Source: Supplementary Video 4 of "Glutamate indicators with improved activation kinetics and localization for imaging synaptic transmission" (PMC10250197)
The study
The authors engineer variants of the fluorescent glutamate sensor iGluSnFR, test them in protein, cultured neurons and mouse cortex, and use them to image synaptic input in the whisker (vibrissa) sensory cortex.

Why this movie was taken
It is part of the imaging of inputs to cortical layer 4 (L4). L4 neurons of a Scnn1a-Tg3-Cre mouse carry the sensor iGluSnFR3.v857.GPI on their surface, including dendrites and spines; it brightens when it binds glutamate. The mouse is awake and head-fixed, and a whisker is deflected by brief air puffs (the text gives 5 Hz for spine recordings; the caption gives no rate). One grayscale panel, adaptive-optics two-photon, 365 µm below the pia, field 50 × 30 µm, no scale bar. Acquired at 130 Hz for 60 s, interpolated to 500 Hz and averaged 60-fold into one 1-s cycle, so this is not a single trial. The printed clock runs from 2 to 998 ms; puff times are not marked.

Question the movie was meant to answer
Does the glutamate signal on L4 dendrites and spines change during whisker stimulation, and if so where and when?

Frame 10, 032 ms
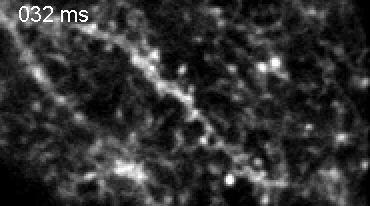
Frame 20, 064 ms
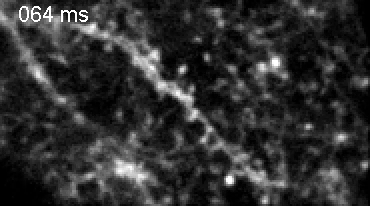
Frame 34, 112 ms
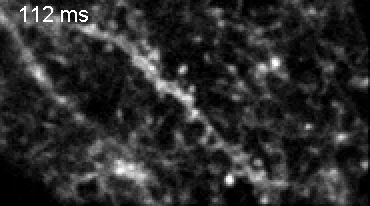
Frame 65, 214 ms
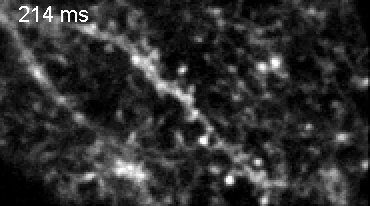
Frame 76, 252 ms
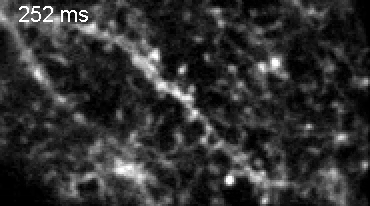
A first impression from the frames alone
One protrusion receives glutamate about 25–30 ms after the early spines on the same dendrite, in all five cycles. Frames: the protrusion is dim when the short-necked head is brightest (12, 214, 414, 614, 812 ms), bright as that head fades (252–254, 448–454, 648–654, 854 ms), and dimmer again by about 284–292, 484–492 and 882–888 ms. Opposite changes on one dendrite argue against movement or a field-wide brightness change. Each frame already averages 60 cycles, so the delay is locked to the presumed 5 Hz rhythm. Knowledge: L4 cells receive both thalamocortical and recurrent L4 synapses. Inference: one dendrite may receive an early feedforward input and a separate later one, for example a recurrent L4 relay, a slower thalamic group, or an off/rebound response as the whisker returns. The background predicts a change on stimulation but not an ordered sequence of inputs along one dendrite.

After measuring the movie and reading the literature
One spine brightens 23 ms after its neighbour
After each whisker puff, one spine-like bump on a cortical nerve-cell branch lights up with glutamate about 20 to 24 ms later than another 13 µm away; the delay is real in this one recording, but the paper's Figure 6f–h already shows it for what look like the same two spots.

What could not be tested comes first: nothing in these movies or figures identifies the axon behind either spot. No cortex was silenced, no puff length was changed, and no second L4-spine recording is available.

What is seen is sound. On the oblique dendrite a short-necked head lights up first and a protrusion about 13 µm away later, in 5 of 5 cycles. Half-rise is at about 8 ms against 27–30 ms, peak at 19 against 39–45 ms. Lag is 23.3 ms overall and 20.6–23.6 ms by cycle, so 25–30 ms was too long. The start is late, not just the decay. Clipping, in-plane movement and field-wide brightening do not explain it.

It is not a special site. In this field 18 of 49 spots are late, all stable between cycle halves, and 5 of 12 along the dendrite; early and late spots are mixed, so there is no ordered wave along it. In the thalamic-bouton movie 0 of 44 are late by the same rule, also after resampling to the slower frame rate. That contrast is one field each.

The paper already shows this. Figure 6f is this field, and its two arrowed spines appear to be these two spots. Figure 6g prints -23 ms and 6h their traces. The text gives lags up to 70 ms across 145 spines and reads them as recurrent input. Supplementary Figure 6 shows a bouton only.

The source is inferred. Intracortical input fits best, since boutons lack the spread. Against it, cortical-silencing recordings found recurrent input starting about together with thalamic input (PMC5027246), so 20 ms is not a single synaptic step. Nor is the early head shown to be thalamic; the authors expect most spine input to be recurrent. The reader's two-pathway account is therefore only partly supported.

One alternative was checked: the air pulse lasts 20 ms, close to this delay, and onsets do form two groups. Yet only 1 of 49 spots lies 17–25 ms after the early group, while 10 lie at 32–45 ms. A simple response to puff end is thus unlikely in general, though not excluded here. A slowly rising sensor at low glutamate (Supplementary Fig. 2) would not leave the trace flat until 23 ms. A crossing neurite could still own the late spine.

I score it low: real, but the paper's own showcase example.

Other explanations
(1) Off response to the end of the puff, about 0.12. For: the pulse is 20 ms, near this protrusion's 19–21 ms onset delay; onsets in the field fit two groups better than one (BIC 400.8 against 424.3; log times 106.3 against 118.9). Against: only 1 of 49 spots, rises 17–25 ms after the early group, while 10 are at 32–45 ms; 0 of 44 boutons are late. Whisker return time is not shown for this recording. (2) Slower, unlabelled thalamic group, about 0.08: labelled boutons argue against, others untested. (3) Spillover from a neighbour, about 0.05: compact spot, shaft barely changes. (4) Sensor kinetics, about 0.03: Supplementary Fig. 2 shows v857 rising slowly at low glutamate (about 16 per s at 3 µM pipette concentration), which could delay a peak; but the protrusion is flat until about 23 ms and then rises, so onset itself is late. (5) In-plane movement, about 0.01; axial movement not measured. (6) Interpolation or row timing, about 0.01: at most about 3 ms between the two rows (arithmetic); bouton result survives resampling to 130 Hz. (7) Overlapping out-of-focus neurite: changes which cell owns the spine, not the delay; not excluded.

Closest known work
PMC10250197 (source, opened): same movie, apparently the same two spots, same delay, recurrent reading; nothing left as new except comparing delay with pulse length, which came out mostly negative. PMC5027246 (opened at matching passages): whole-cell L4 barrel recordings with cortical silencing; thalamic share of L4 excitatory current 0.46, recurrent input engages about together with it; somatic sums, not spines. PMC2653726 (opened at matching passages): population model, feedforward delay 2–3 ms, recurrent excitation constant 8–10 ms; reference list names Kyriazi 1994 on OFF responses (not opened). PMC5479597 (opened at matching passages): VPM touch latency about 3 ms, L4 model; no spines. PMC11978071 and PMC6924959: seen in search only.

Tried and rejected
Whole-field brightness change. In-plane movement: first registration gave exact zeros and was distrusted, a second attempt failed on a software argument, a least-squares estimate with an imposed-shift control replaced it. Clipping. Repeated frames: none. Frame rate as cause of the bouton contrast: rejected by resampling. Off response at +20 ms as the general cause: 1 of 49. Supplement keyword searches of checks: invalid, replaced by checks. The two-group test was made after the pattern was noticed and on one field.

